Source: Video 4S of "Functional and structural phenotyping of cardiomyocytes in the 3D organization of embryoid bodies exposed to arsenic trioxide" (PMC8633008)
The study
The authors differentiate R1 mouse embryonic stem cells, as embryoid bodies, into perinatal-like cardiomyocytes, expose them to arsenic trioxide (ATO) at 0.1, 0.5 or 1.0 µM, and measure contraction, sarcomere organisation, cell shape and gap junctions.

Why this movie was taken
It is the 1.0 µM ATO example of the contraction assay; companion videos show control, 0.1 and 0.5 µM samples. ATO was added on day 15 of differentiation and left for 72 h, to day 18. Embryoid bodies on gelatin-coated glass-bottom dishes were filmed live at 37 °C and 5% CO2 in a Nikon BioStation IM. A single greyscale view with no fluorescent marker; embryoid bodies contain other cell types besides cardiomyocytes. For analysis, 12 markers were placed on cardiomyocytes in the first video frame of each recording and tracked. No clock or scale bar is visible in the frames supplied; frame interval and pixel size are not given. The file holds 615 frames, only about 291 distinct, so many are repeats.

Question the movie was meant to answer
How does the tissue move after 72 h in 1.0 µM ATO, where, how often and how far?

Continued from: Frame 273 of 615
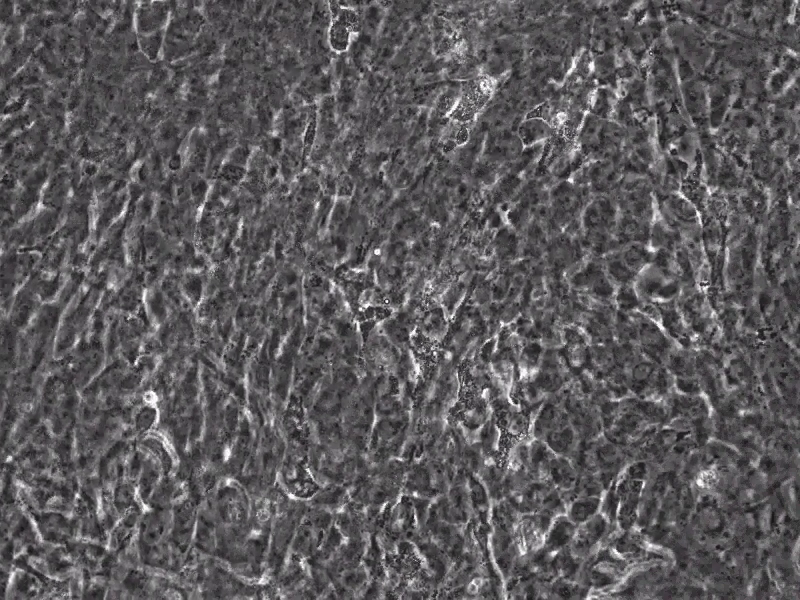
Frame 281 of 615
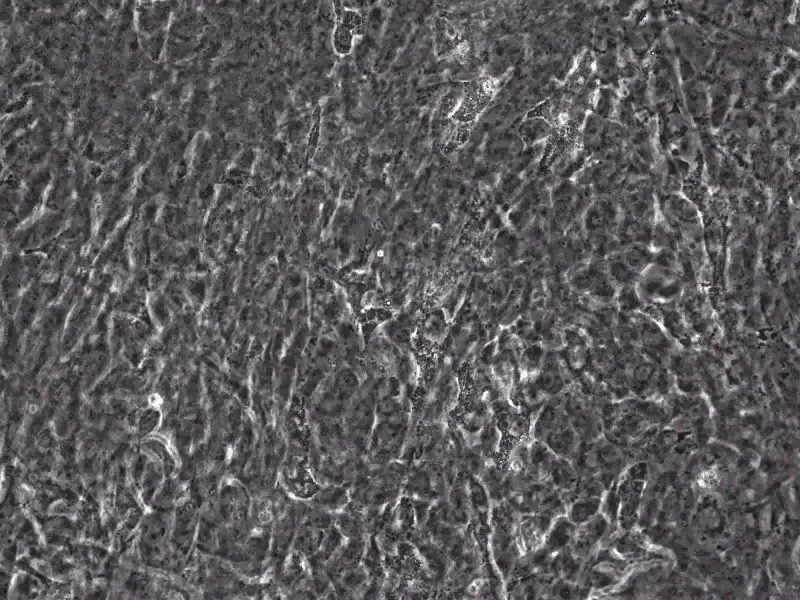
The elongated cells probably relax from the third closely spaced beat. The refractile body and elongated cells move back toward the polygonal region, covering most of the distance by 276 and a little more by 280, then hold through 281. Falling calcium and cross-bridge detachment presumably let the stretched sheet recoil quickly at first and then settle. Around 277, however, the upper middle is pulled out again and the inner margin of the polygonal region is drawn inward, almost as far as the body moves in a beat, before both recover by 281. A second group of myocytes thus contracts while the elongated cells relax.

Between 273 and 281 the small ring in the outer cells travels slightly farther than the body, the outline at the upper edge about as far, and the middle and the junction below little more than half, so recoil among the elongated cells retraces the contraction map.

The body still looks partly ring-like at 276 and 280, when its position is already close to rest, and looks filled only at 281. Its appearance is therefore a looser sign of shortening than I suggested: sheet height may recover later than in-plane position, or focus may vary slightly.

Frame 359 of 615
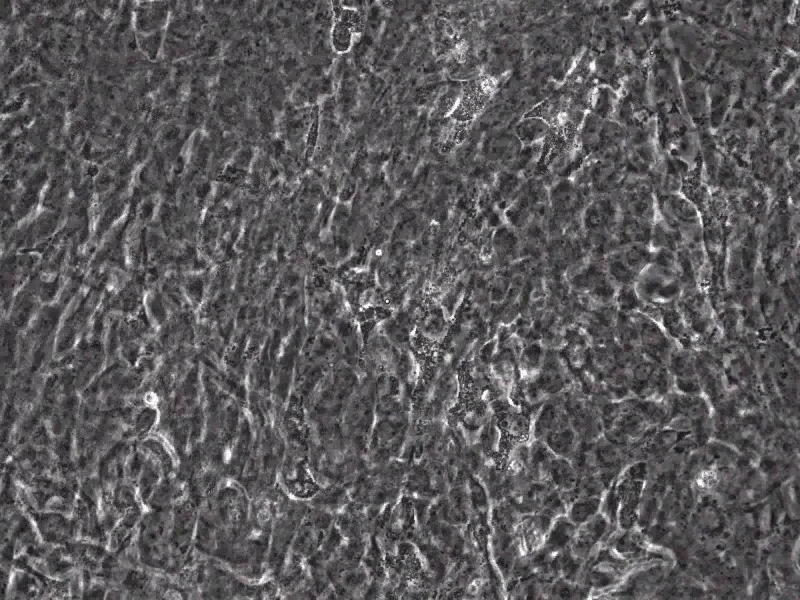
The myocytes beat throughout the interval, and 359 catches one more contraction. The refractile body and elongated cells are pulled away from the polygonal region at least eight times, among them at 289, 299, 305, 309, 335, 339 and 349, and always return to the same resting position between pulls. A fresh calcium release and sarcomere shortening presumably drive each. The upper middle and the polygonal region contract too, often when the elongated cells are at rest, as at 329 and 333, so the sheet as a whole does not pause.

At 333 the polygonal region draws together, its inner margin moving about as far as the body moves in a beat, while the body hardly shifts. Cells converging on a spot within that region make local shortening likelier than a passive pull from the elongated cells.

The contraction at 359 is familiar: the dot in the middle of the sheet moves about half as far as the body, a junction below about two-thirds, and the polygonal centre about a fifth. The unchanged rest position argues against lasting contracture or detachment.

The body already looks partly ring-like at 320 and 333 while at rest, which further weakens that appearance as a sign of shortening.

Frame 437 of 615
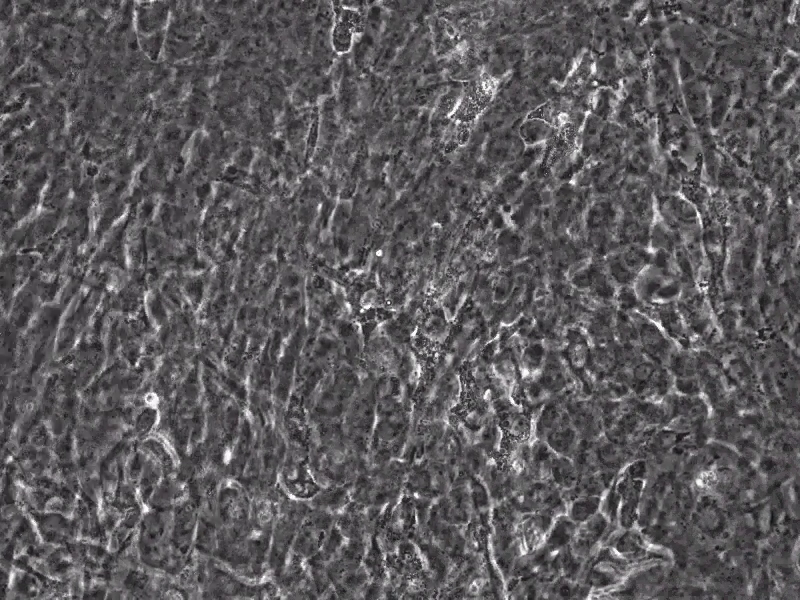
The myocytes keep beating, with at least eleven more contractions of the elongated cells between 359 and 437. After the beat at 359 they return to rest and are pulled away from the polygonal region again at 363, 381, 387, 391, 397, 401, 407, 411, 417, 427 and 437. Calcium release and sarcomere shortening presumably drive each pull. The matching positions at 397 and 411 are separate beats, because the tissue is near rest at 399, 403, 405 and 409. At 399 the upper middle is pulled out strongly while the elongated cells are nearly home, so the two parts still peak at different moments.

The body at 437 lies close to where it did at 359, and the rest position also repeats, so contractile reach and elastic recoil seem stable over this interval. The small ring in the outer cells moves somewhat farther than the body, the middle of the sheet and junction below less, and the polygonal region about a quarter as far in this image.

The body is now ring-like at rest and when displaced, so I should drop that appearance as a sign of shortening; slow focus or height drift is more likely.

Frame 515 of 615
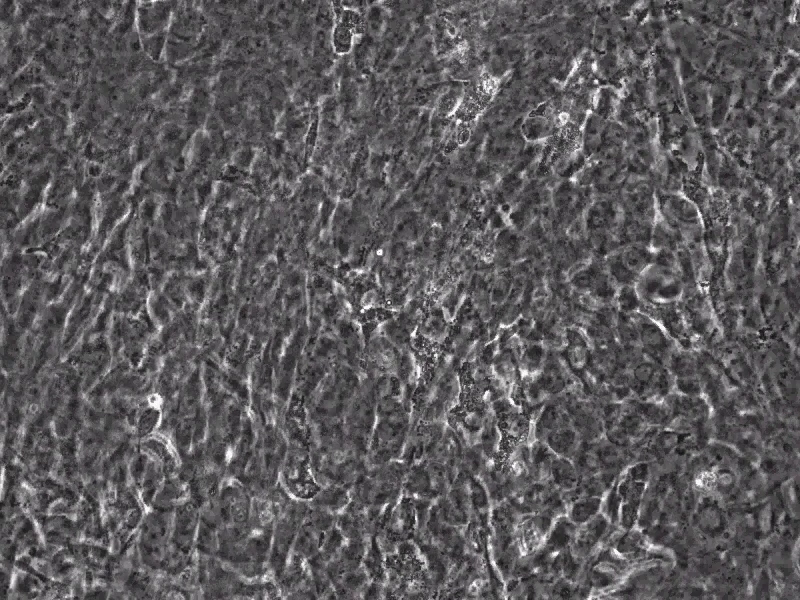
The myocytes relax from the contraction caught at 437 and beat at least eleven more times before the current frame. The refractile body and elongated cells are pulled away from the polygonal region at 441, 447, 451, 461, 465, 475, 479, 487–489, 493, 503 and 513, returning to rest between, as at 449, 463 and 477. A new calcium release and sarcomere shortening presumably drive each pull, with calcium removal and elastic recoil restoring the sheet. The upper middle and the polygonal region also contract, at 459, 463 and 473 for example, mostly while the elongated cells are near rest. At 515 the elongated cells have recovered, but the upper middle is still partly displaced.

The body and the small ring in the outer cells return at 489 to nearly their 437 positions, while the middle of the sheet moves only about a third as far and the polygonal centre less. Contractile reach shows no obvious decline late in the recording, and the number of beats matches that of the preceding stretch of equal length, so there is no sign of slowing.

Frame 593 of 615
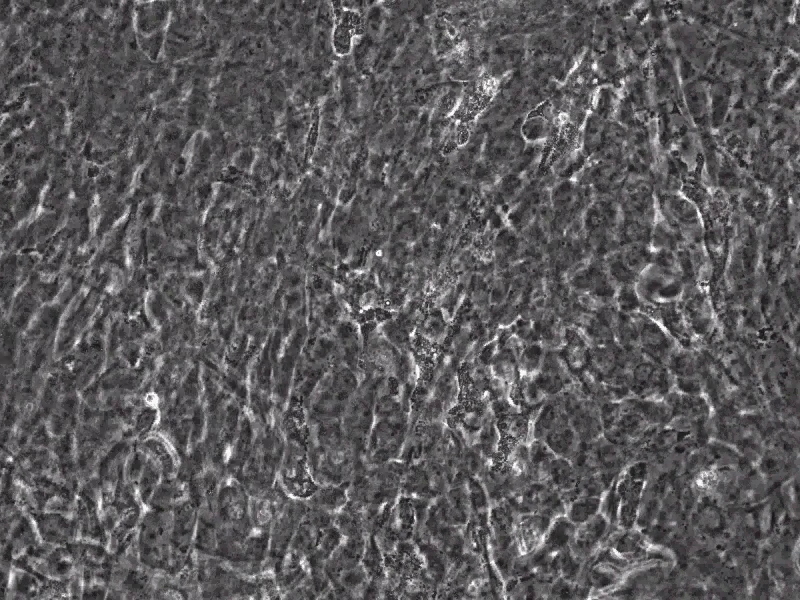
The myocytes go on beating up to 593, which catches one more contraction. The refractile body and elongated cells are pulled away from the polygonal region at least nine times, at 519, 523, 535, 539, 555, 559, 569, 583 and 593, presumably each by a fresh calcium release and sarcomere shortening. They return to the same resting position between pulls, which argues against creeping contracture or detachment late in the recording. The upper middle and the polygonal region also contract at 549, 563, 573 and 577, when the elongated cells are at or near rest, so the two parts of the sheet remain out of step.

At 593 the small ring in the outer cells moves farther than the body, the middle and the upper middle of the sheet about half as far, and the polygonal centre about a third. The bright spot among the outermost cells reappears with this displacement, suggesting that contraction also changes local thickness or height there. The body is partly ring-like at rest from 554, so its ring remains a poor sign of shortening. None of this isolates an arsenic effect.

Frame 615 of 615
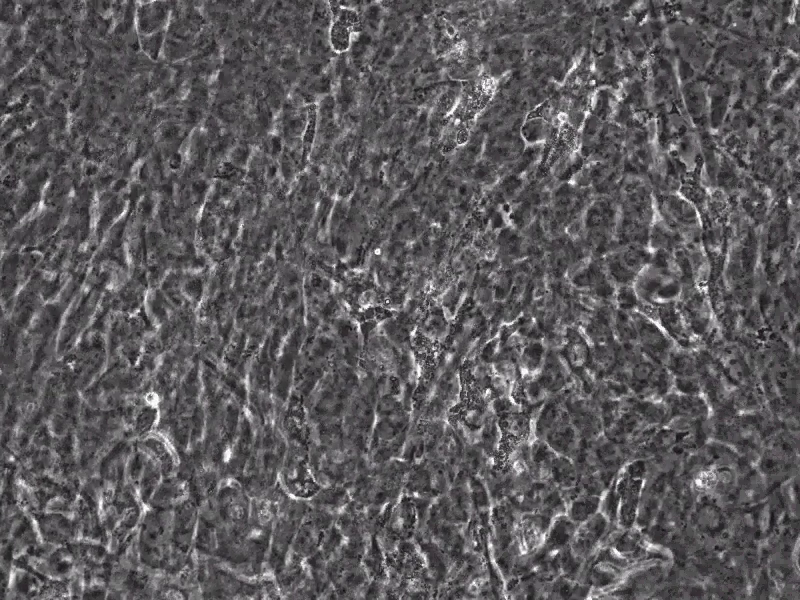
The myocytes are still beating when the recording ends. After the beat caught at 593 the elongated cells are near rest at 597, are pulled out at 599, rest at 601, are pulled out again at 609, rest at 611 and are displaced once more at 613 and 615, so they fire at least three more times. At 605 the movement is mainly of the upper middle and the polygonal region, while the refractile body shifts only a little; at 609 the elongated cells move and the upper middle hardly does. These are two contractions in different parts of the sheet. Renewed calcium release and sarcomere shortening presumably drive each pull.

At 615 the body lies nearly where it did at 593, the upper middle is pulled much farther, and the inner margin of the polygonal region is drawn inward about as far as the body moves. Both groups of myocytes are therefore shortening in this last image.

So tissue exposed to 1.0 µM arsenic trioxide for 72 h keeps contracting, recoiling and transmitting force locally, with parts of the sheet out of step. Whether its rate, regularity or timing is abnormal needs faster images, their timing and replicate controls.

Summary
In beating embryoid-body tissue, spontaneous action potentials release calcium, sarcomeres shorten, and junctions and adhesions pass the pull to neighbours; calcium removal and elastic recoil restore rest. This is known from other work; the movie shows only motion.

After 72 h in 1.0 µM arsenic trioxide, the sheet deforms and recovers throughout the recording, most likely because myocytes are beating. The elongated cells and the refractile body, probably a passive passenger, are pulled away from the polygonal region and spring back at least 82 times, with no long pause. The upper middle of the sheet and the polygonal region also contract, often at a different moment, for example at 211, 333 and 605, when the elongated cells are near rest. Rest position and reach change little, with no visible detachment, rearrangement or contracture.

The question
Where: motion is strong among the elongated cells and in the upper middle, about half as large in the middle, smaller at the centre of the polygonal region, and almost absent only at the margin beyond it. The polygonal cells draw together, and their inner margin moves nearly as far as the elongated cells (compare 281 with 333, or 225 with 229).

How far is relative only: the refractile body moves about a third of its own width at 225.

How often: the elongated cells' motion has its strongest rhythm at about one beat per 2.2 distinct images, or 4.7 file frames. This is so near the sampling limit that a faster rhythm could look the same. Apparent holds of the elongated cells are probably such strobing. The companion control beats about once every 15 file frames, as one pattern with clear rests; the 0.1 and 0.5 µM samples beat about every 9 and 11. If all were filmed at the same interval, this sample beats fastest. Reach is comparable with the control if the scale is the same. One field per dose, with no timing, cannot establish an arsenic effect.

Frame 1 catches the elongated cells near rest but the polygonal region contracted, so markers placed there would not all start relaxed.

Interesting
First, two parts of the sheet contract out of step. In the control one pattern carries about 93% of the motion; here it carries 58%, and a second carries 23%. Slowed conduction, block between two groups, or separate pacemakers could explain this, as could the anatomy of this embryoid body; the 0.1 µM sample also has more than one pattern. I am confident of the different timing, not of its cause, and cannot say whether the two keep a fixed relation. Voltage or calcium imaging with connexin-43 staining of the same field would test it.

Second, much of the displacement runs across the elongated cells' long axis. They may be dragged by myocytes elsewhere, perhaps outside the view, or their sarcomeres may not follow cell shape. I am fairly sure of the direction, unsure of the source. Wider-field strain maps with α-actinin imaging would test this.

Third, the polygonal cells converge on a spot within their own region, so they probably include active myocytes, although phase contrast alone cannot identify them. Troponin staining of the same field would.

